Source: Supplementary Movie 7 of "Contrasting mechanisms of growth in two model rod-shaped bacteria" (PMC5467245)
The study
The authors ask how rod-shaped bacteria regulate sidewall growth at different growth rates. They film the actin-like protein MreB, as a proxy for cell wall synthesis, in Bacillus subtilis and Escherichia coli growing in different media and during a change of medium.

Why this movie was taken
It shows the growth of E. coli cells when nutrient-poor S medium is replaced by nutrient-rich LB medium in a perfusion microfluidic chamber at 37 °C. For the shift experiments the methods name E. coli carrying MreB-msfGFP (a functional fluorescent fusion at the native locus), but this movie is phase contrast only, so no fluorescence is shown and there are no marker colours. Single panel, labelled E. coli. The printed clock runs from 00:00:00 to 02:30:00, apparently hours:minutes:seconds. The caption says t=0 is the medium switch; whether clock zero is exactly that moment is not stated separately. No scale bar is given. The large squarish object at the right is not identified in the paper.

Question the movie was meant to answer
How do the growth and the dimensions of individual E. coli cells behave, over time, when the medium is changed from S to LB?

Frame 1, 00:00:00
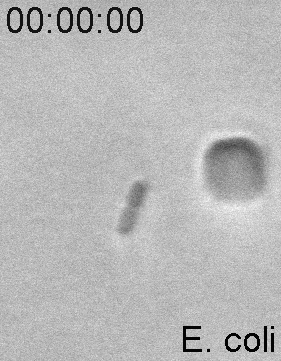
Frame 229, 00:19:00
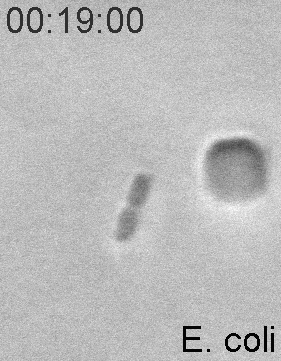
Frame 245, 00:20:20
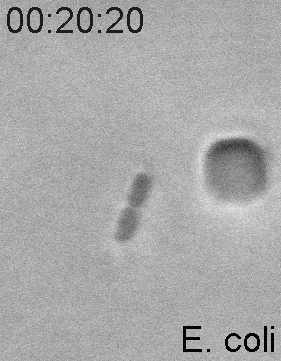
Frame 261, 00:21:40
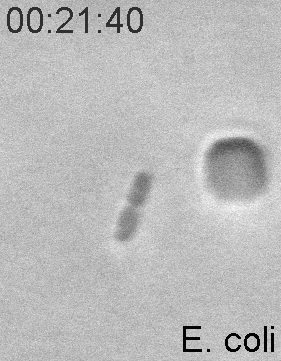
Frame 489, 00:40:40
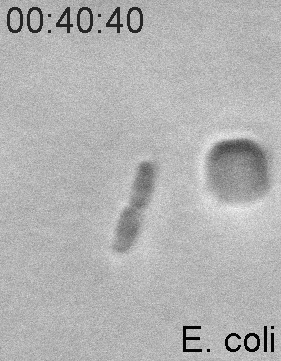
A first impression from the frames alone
Width overshoots: cells widen early, hold, then slim again while still growing fast. Rods become about a quarter to a third wider by 45-50 min and hold that until about 85 min. The topmost lineage then slims almost to its starting width by about 01:58, though growth stays near 20-min doubling. The textbook expectation is a lasting wider state in rich medium, so the relapse is unexpected. A temporary lag of envelope synthesis behind volume growth is one inferred cause. Focus changes and crowding limit the late values, but the topmost rods are uncrowded and the early cells have sharp sides beside an unchanged fixed object.

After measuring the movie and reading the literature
Late bacterial slimming matched by constant-width control
E. coli moved to rich medium look wider for 50 minutes, as the authors already plotted, and then look slimmer again, but a Bacillus colony filmed the same way, an organism reported to keep its width, shows a rise and fall of similar size, so this movie cannot establish a true width overshoot.

The test this claim most needs, a true diameter from membrane stain or z-stacks, cannot be run on one phase-contrast movie, nor is there a second E. coli upshift colony. What follows concerns apparent width in one colony.

E. coli is wider in rich than in poor medium; the question is whether cells overshoot and slim again. The early half is sound and already published: both founders (2 of 2) widen by 24-30% in 50 minutes, and Supplementary Fig. 13b plots a rise from about 0.9 to 1.3 um.

The relapse is the new claim. Topmost rods do measure thinner late, 13-13.5 px around 118 min against 18-19 px at 50-60 min. Single readings are biased by how a rod lies: the immobile pillar has unequal edges, and orientation raises the explained variance from 0.32 to 0.75. I first took this for most of the answer. A matched test corrected me: among late cell-times with an earlier reading at the same orientation, 19 of 19 are narrower against the global background and 18 of 19 against their own halos, by 3.1 and 1.9 px. These come from six related cells; 16 of 35 late cell-times had no match. The fall is not special to the topmost lineage, since it remains without it, and it has not begun by 85 min.

The companion B. subtilis colony limits what this can mean. The authors report constant width there to 50 min, and steady-state diameters differ little between media. Yet its apparent width rises from 12.1 to 14.8 px and returns to 11.6 px, with 9 of 9 matched late readings lower by 2.0 px, or 1.9 px against local halos, the latter equal to E. coli. E. coli falls about 1 px more only against the global background, the reference most exposed to halos from neighbours. So a fall of this size cannot be read as biology from this film. Which optical effect is responsible is not identified, and a real transient in one or both species remains possible.

The proposed cause, surface synthesis lagging volume, is measured in cells leaving stationary phase (PMC8009875), a different situation; nothing here tests it. The paper's widths, allowing for a constant offset between its two methods, do not imply an overshoot at 50 min (inference).

Verdict: early widening is confirmed and reported; late apparent slimming is present but matched by the control. Imaging cause about 65% likely, true E. coli overshoot about 20%.

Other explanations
1. True width overshoot in E. coli, possibly from envelope synthesis lagging volume (about 0.2). For: 18-19 of 19 matched late cell-times are narrower; a ~10 min lag is measured in E. coli leaving stationary phase (PMC8009875). Against: B. subtilis falls equally in the local metric; no fall by 85 min; the local cluster interval reaches zero. The lag mechanism itself is untested here.
2. A real transient hump in both species (about 0.07, inference). For: both movies show it. Against: the authors' population averages show constant B. subtilis width over 0-50 min, where this colony reads about +20%.
3. Narrowing special to the topmost or free-end lineage (about 0.03). Against: the fall is unchanged, or nearly so, without it (4.3 / 2.6 px).
4. Nutrient depletion or slowing growth (about 0.03). For: known in batch culture (PMC13018629). Against: constant perfusion; the top rod grew from 51 to 90 px between inset axis endpoints in 16 min.
5. Pure noise (about 0.02). Against: consistent sign in nearly all matched readings.

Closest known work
Nearest: PMC8009875 (opened): E. coli leaving stationary phase widens within minutes, ~25%, maximum at ~1 h, then changes gradually as growth slows; surface synthesis lags ~10 min. Same: early widening and the proposed lag. Different: batch outgrowth with depletion, not an upshift under perfusion. PMC5467245 (source; passages, figures and supplement opened): same experiment, widening to 50 min. PMC13018629 (opened): transient size rise and fall in batch culture, removed by sustained fresh medium. PMC6742476 (opened): shift model; the passages read describe a transient aspect-ratio change. PMC6691162 (opened): length overshoots after a shift-up while width rises later; width overshoot in thymine-limited thyA mutants. PMC11368818 and PMC13194920, opened: optical and phase-contrast limits on bacterial width. Left as new, if real: a fall in width at 85-125 min of an upshift under perfusion with growth still fast; not established here.

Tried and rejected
Orientation as the main cause of the fall (my first reading): withdrawn, since 18-19 of 19 orientation-matched cell-times still fall. Topmost lineage as a special case: rejected. Gross refocusing: pillar edges stable to 108 min, softer at 111 min. Repeated or spliced frames: none seen, differences never approach zero. Noise: rejected. My earlier cell-time bootstrap gave intervals that were too narrow; replaced by resampling cell names, which still treats renamed relatives as independent. Readings above 25 px, mostly merged neighbours, were excluded. In B. subtilis orientation matters little (amplitude about 0.5 px). Not runnable: true diameter by membrane stain or z-stack, a constant-medium E. coli colony in the same chamber, and a second E. coli upshift colony.

